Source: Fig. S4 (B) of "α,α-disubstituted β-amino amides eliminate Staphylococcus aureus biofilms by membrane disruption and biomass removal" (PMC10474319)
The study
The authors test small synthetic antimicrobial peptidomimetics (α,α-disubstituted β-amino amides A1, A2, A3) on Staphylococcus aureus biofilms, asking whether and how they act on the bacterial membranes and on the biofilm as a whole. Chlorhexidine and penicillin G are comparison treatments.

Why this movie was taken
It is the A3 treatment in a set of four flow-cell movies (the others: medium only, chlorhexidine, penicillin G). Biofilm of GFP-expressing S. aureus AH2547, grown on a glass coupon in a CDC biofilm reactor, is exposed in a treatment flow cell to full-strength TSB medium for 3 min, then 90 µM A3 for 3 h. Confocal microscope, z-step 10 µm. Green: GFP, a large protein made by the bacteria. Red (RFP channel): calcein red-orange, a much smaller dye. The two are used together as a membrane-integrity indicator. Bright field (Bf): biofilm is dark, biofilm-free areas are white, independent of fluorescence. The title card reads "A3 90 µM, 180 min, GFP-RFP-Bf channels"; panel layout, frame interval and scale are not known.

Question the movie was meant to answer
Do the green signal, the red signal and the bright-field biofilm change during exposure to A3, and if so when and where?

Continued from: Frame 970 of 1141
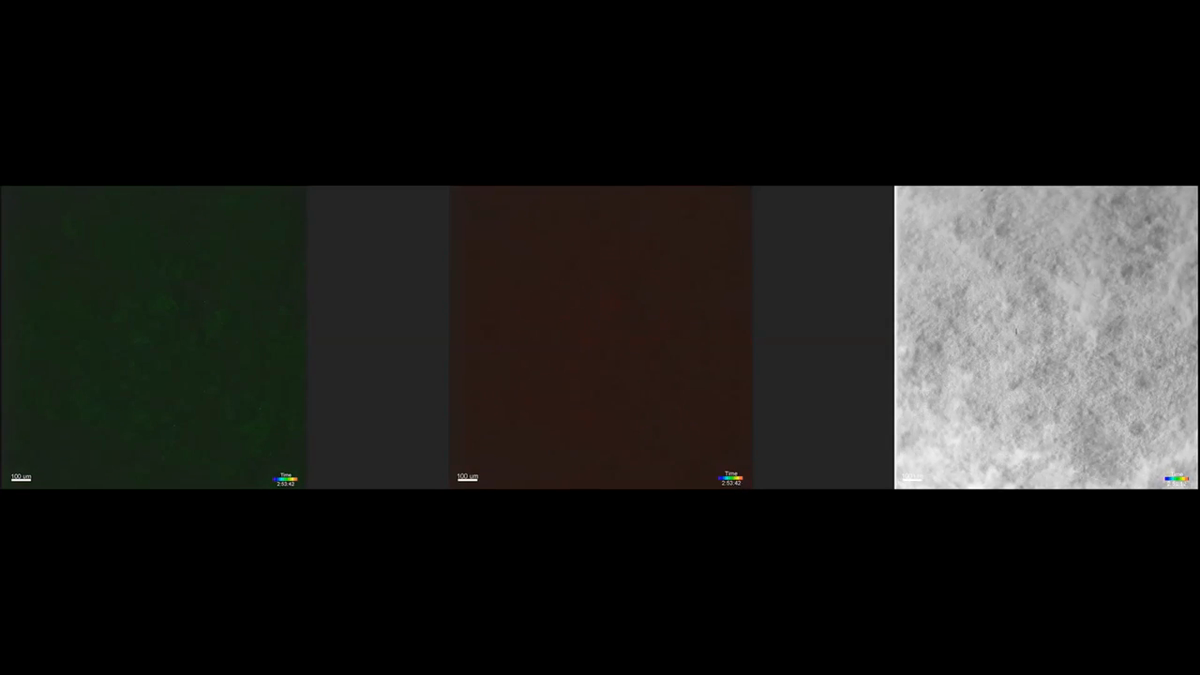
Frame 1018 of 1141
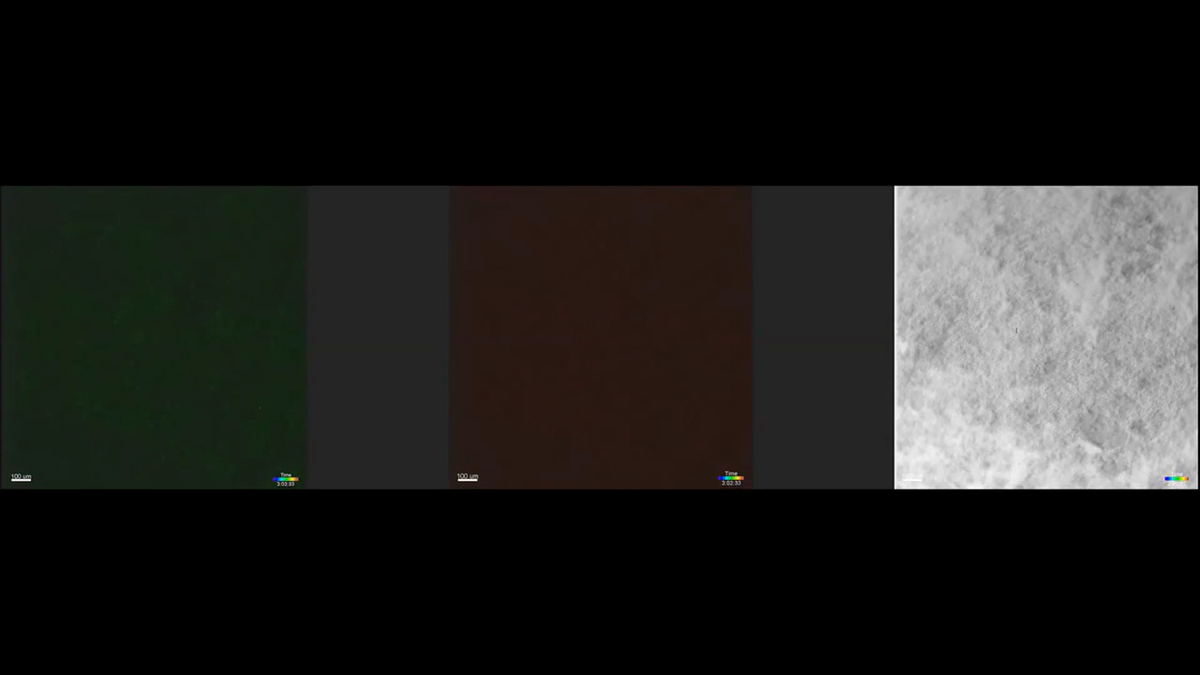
The biofilm keeps giving way along its lower margin, now also by an abrupt tear, just as the planned three hours in A3 end (about 3 h 3 min on the movie's clock). The small dark clump in the lower left sheet first stretches into a thin streak beside a pale spot. Within a few minutes the streak is gone but the spot remains, so the biomass I called rearranged was only briefly held there; it has probably spread out or washed away. The thinned zone at the lower left spreads a little further up the sheet, more slowly than in the previous ten minutes.

In the last two or three minutes an opening at the bottom edge becomes a sharp pale slit with a dark rim, as if softened matrix were tearing or folding under flow. Its crisp edge is hard to explain by focus drift.

Bright field still shows the dense upper patch and central gap, so cohesion fails regionally. GFP fades to almost nothing and calcein is unchanged, so most cells had lost their markers well before this loosening. Lysis may have weakened the matrix, but ordinary shedding under flow could contribute.

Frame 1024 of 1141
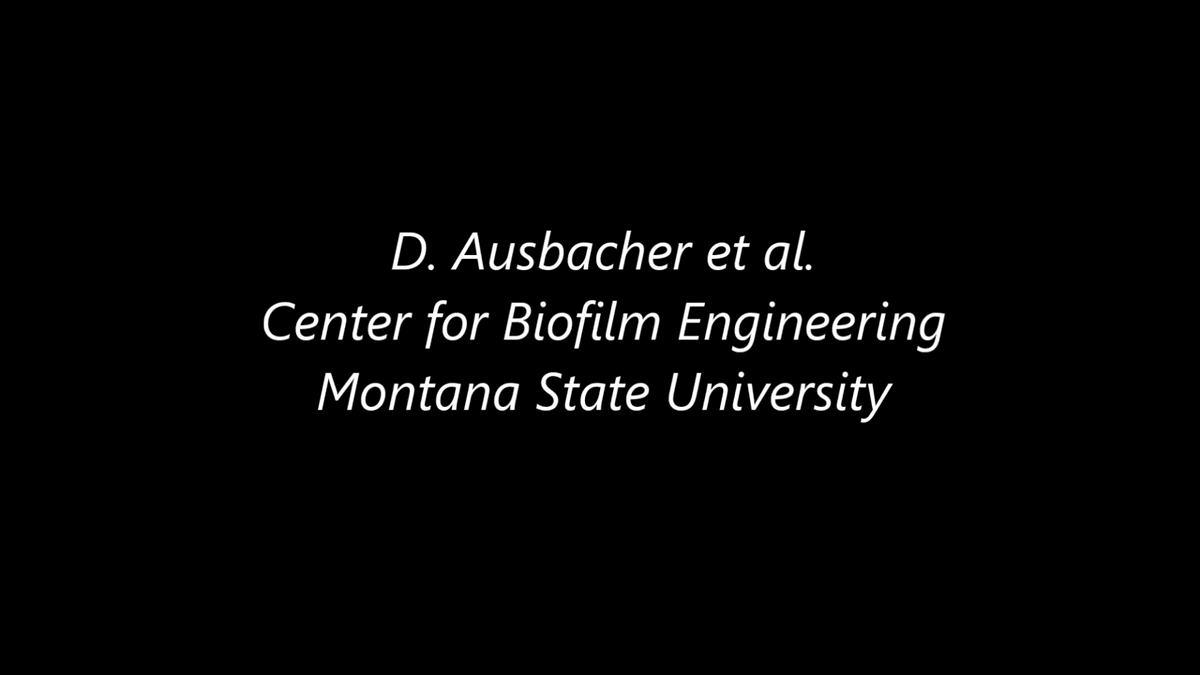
The recording ends here, about 3 h 4 min on the movie's clock. The biofilm does not visibly change in the last time point before the credits: the slit near the bottom edge stays open, the lower-left zone stays thinned, and the dense upper patch and central gap are still recognisable. Most of the sheet is still attached.

Over the whole exposure, the bacteria lost calcein first, in a burst from about 10 to 17 min with only a small loss of GFP, while the biomass darkened. After a lull they lost both markers together, fastest between about 1 h and 1 h 45 min, as the biomass paled. Local loosening came last, from about 2 h. That order fits membrane lesions that first pass the small dye, then leakage or lysis that may have weakened the matrix. In the medium-only movie about four fifths of GFP and more than half of calcein remain at two hours, so bleaching and ordinary efflux explain only part of the loss here. Late loosening could still include ordinary shedding, and loss of markers does not by itself show that every cell is dead.

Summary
In this biofilm, S. aureus cocci are anchored to glass by their matrix, and each cell's membrane keeps dye and protein inside. At time zero the clusters held both GFP and calcein. At about 10 min, roughly 7 min into A3 if the switch came at 3 min, the whole sheet responded at once: calcein fell to about two thirds by 17 min, GFP lost only about a tenth, and the biomass darkened while the gaps did not. After a lull to about 35 min, both markers fell together, fastest and at a nearly constant rate from about 1 h to 1 h 45 min, with GFP turning granular and the biomass paling. GFP was near half at 1 h 22 min, a third at 1 h 44 min and under a tenth at 2 h 30 min; calcein kept somewhat ahead of it.

Local loosening began at the lower left near 2 h 3 min, and that margin thinned further until about 3 h 4 min, but most biomass stayed attached. Graded membrane damage, then leakage or lysis, probably explains this order.

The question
All three signals change, and comparison with the other three movies narrows down why. Calcein drops first, across the whole sheet (frames 169–205), then both markers decline together (mostly frames 400–690), with the upper sheet and left side only a few minutes ahead of the compact central clusters. Bright-field biomass darkens at frames 169–221, pales steadily afterwards, and loosens locally from about frame 720, mainly at the lower left (frames 897–1018). In medium alone, about four fifths of GFP and more than half of calcein remain at two hours, against about a fifth and an eighth here, and there is no early burst. Bleaching and dye efflux therefore explain only part of the loss, mainly of calcein. Medium-only biomass darkens slowly instead of paling, but its view blurs late on. Detachment cannot explain the marker loss either: in penicillin G nearly the whole biofilm washes off between about 1 h 40 min and 2 h and bright field turns white, which never happens here. Chlorhexidine gives a smaller version of the early burst and a slower, partial loss of both markers. Membrane permeabilization by A3 fits best; GFP quenching and focus change could add, and each treatment is a single field shown as display brightness.

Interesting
First, the early calcein burst, the slight GFP dip and the darkening of biomass share one onset, in A3 and more weakly in chlorhexidine, but not in medium or penicillin G. Membrane attack may briefly condense cytoplasm or matrix before leaking cells scatter less light. Confidence is good for the timing and low for the cause; transmitted light in several focal planes and electron microscopy at 10–20 min would test it.

Second, the response was nearly simultaneous everywhere. Calcein's early drop reached its midpoint within about three minutes across the sheet, and GFP loss did not depend on distance from a gap beyond about 40 µm. A3 access from the side therefore seems not to limit the effect, and the hour-long wait for most GFP loss more likely reflects how membrane or wall damage grows inside cells. I am fairly sure of the pattern and unsure of the cause; labelled A3 with a membrane-potential reporter could separate them.

Third, loosened biomass shifted, sometimes refilled, and mostly stayed attached, after most marker was gone. Drained cells may leave a soft but cohesive matrix; DNA released by lysis is itself a matrix component in this species [PMC11188362], so lysis need not only weaken it. Confidence is moderate for the order and low for the cause; matrix stains, microrheology, and DNase or protease treatment under matched flow would test it.

